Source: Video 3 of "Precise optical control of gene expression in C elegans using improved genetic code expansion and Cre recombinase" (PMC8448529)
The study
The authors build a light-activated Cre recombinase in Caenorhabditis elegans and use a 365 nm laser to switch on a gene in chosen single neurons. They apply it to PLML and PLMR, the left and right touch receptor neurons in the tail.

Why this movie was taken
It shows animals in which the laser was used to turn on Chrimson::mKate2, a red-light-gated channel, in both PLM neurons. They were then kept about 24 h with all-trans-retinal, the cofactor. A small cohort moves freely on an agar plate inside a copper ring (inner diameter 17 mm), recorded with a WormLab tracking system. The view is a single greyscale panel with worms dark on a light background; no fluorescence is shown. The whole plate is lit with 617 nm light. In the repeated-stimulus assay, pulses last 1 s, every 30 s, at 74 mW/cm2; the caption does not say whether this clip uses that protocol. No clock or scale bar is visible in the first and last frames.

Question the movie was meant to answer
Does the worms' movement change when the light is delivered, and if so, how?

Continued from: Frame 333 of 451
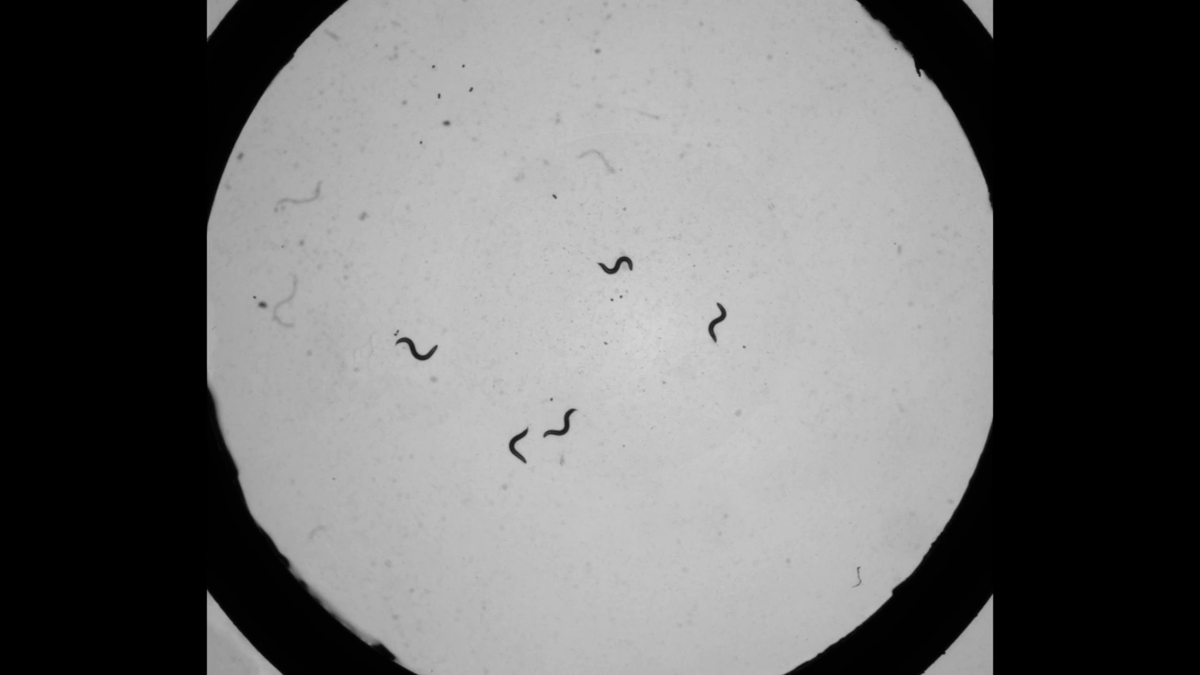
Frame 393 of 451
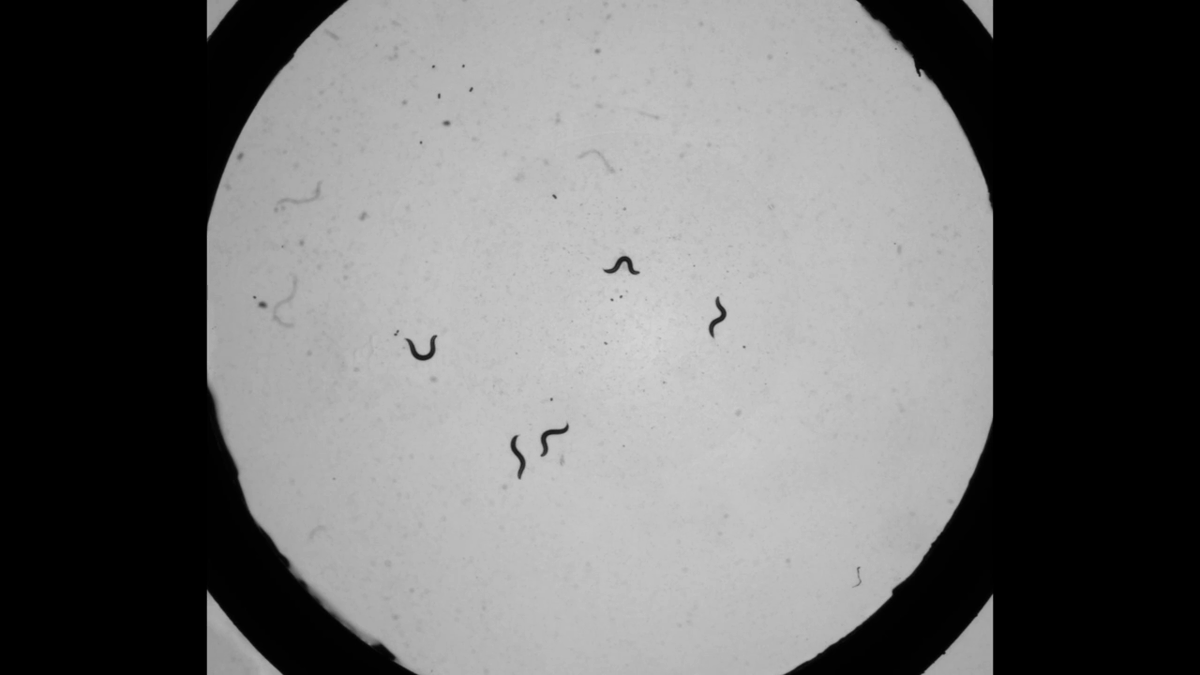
Forward drive now runs at a different pace in each worm. The follower of the lower pair gains about 40% of a body length, holding nearly 0.2 mm/s. The leader gains about 30%, first slowing and then picking up again to a similar speed. The uncoiled worm and the central worm each cover a little under a fifth, at roughly 0.1 mm/s. The far-side worm, which had been backing and then resting, now moves steadily forward by about a tenth of a body length, somewhat faster than it crept before the light. None reverses in this stretch.

B-type motor neurons are still passing bends tailward: the central worm and the uncoiled worm each slide through a bend that stays fixed on the agar while the front end extends and starts another. The follower steers its front downward until it runs beside the leader.

The caption disappeared about seven seconds ago, far longer than Chrimson closure would explain. Persistent AVB and motor-circuit activity is likely. Touch neurons also release FLP-20, a peptide required for an arousal state that lasts one to two minutes after mechanical stimulation (PMC6162336), so it could contribute here. Individual differences may reflect uneven Chrimson expression or arousal state.

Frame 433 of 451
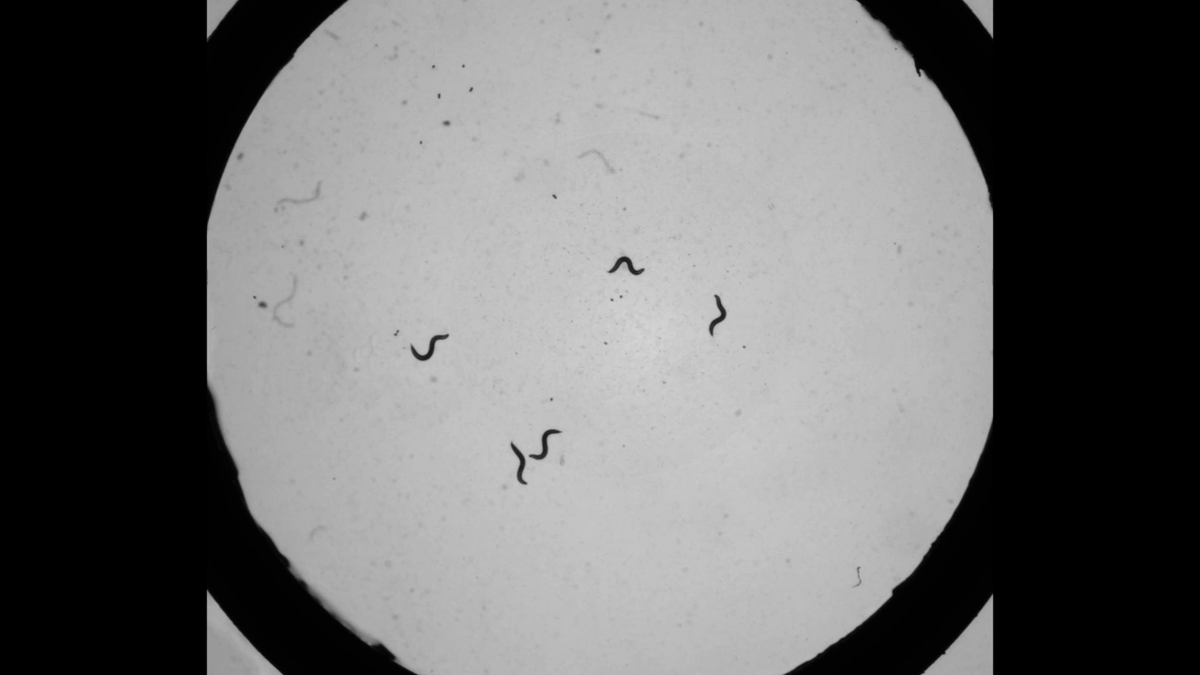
Forward drive continues in the running worms, still easing a little in all but one. The follower of the lower pair gains about a quarter of a body length, its leader and the uncoiled worm about a sixth, and the central worm about a tenth, while the far-side worm only creeps. At about 0.18, 0.13 and 0.07 mm/s, the follower, leader and central worm are slightly slower than over the preceding stretch. The uncoiled worm is the exception and has picked up to nearly 0.15 mm/s, so pace fluctuates within a slow overall decline.

B-type motor neurons still pass bends tailward. The uncoiled worm slides through its deep bend as its front unfurls into a new one, turning a U into an S. None reverses in this stretch, so AVA and AVD probably remain quiet.

The follower swings its front toward the leader's flank, closing to within about 0.15 mm; contact could excite nose-touch neurons such as ASH and trigger a reversal.

The caption vanished about eight seconds ago. That suits a lasting command-circuit state, although spontaneous forward crawling can now account for part of it, most easily in the central and far-side worms, which are close to their baseline pace.

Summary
PLML and PLMR normally report tail touch. From other work, they promote forward crawling through PVC and AVB and restrain the reversal circuit; here Chrimson should depolarise them without touch. Times assume one second per countdown digit (about 30 frames per second).

For the first 5 s (frames 1–155) the worms crept at only tens of micrometres per second, using the 17 mm ring as scale. One lay coiled, and the leader of the lower pair backed slowly until about frame 93. The LED caption ran from frame 154 to 179. A faint brightening of the agar, also seen in the paper's mock-treated clip, suggests light from about frame 157 to 187, close to the 1 s pulse of the assay. Three worms stepped off at frame 157 and all five by 161, along different headings, at about 0.25–0.4 mm/s. The coiled worm, already uncoiling slowly, ran with the others from frame 161.

The far-side and central worms slowed before the light went off. The far-side worm then backed by about 0.17 mm between frames 261 and 301 before creeping forward again. The lower pair and the uncoiled worm kept running, still at 0.13–0.18 mm/s at frame 433, with bends passing tailward.

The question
Yes, movement changes: the worms begin fast, directed forward crawling within about a tenth of a second of the caption appearing. Frames 1–155 against 157–185 show the speed-up clearly, and frames 225–433 show it persisting in most animals. Forward direction is supported by blunt heads leading and fine, pointed tails trailing along the same track.

Mock-treated worms, with retinal but no uncaging, show no shared jump in speed in the paper's companion clip, which argues against light or warming alone. Most worms with Chrimson in only PLML or only PLMR do speed up in theirs. Limits remain: light timing is inferred, the image refreshes only every fourth frame (about 0.13 s), this is one stimulus and five worms, and no retinal-free animals of this line were available for comparison.

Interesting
1. Crawling stayed fast about 8 s after the caption in three worms. This could mean persistent command-circuit activity or peptide arousal such as FLP-20, whose effect lasts 1–2 min after touch (PMC6162336). I am fairly sure of the persistence, unsure of the cause. Test it with a recorded light-off signal, calcium imaging of AVB, and *flp-20* mutants.

2. The far-side worm ran for about a second, crept, then reversed at frames 261–301, more than two seconds after the light. Its Chrimson level, PLM recombination on one side only, or arousal state could differ, or the reversal could be spontaneous. I am confident of the reversal, but one worm proves little. Test it by measuring mKate2 in each PLM, then giving that worm repeated pulses.

3. The lower leader was backing before the light, with its tail leading, but it stopped about two seconds before the light and was edging forward when the light came. The light therefore did not interrupt its reversal, and this movie does not test whether PLM can cut one short by inhibiting AVA and AVD. I am fairly sure of the order of events. Test it by triggering light during spontaneous reversals, with and without AVA/AVD ablation.

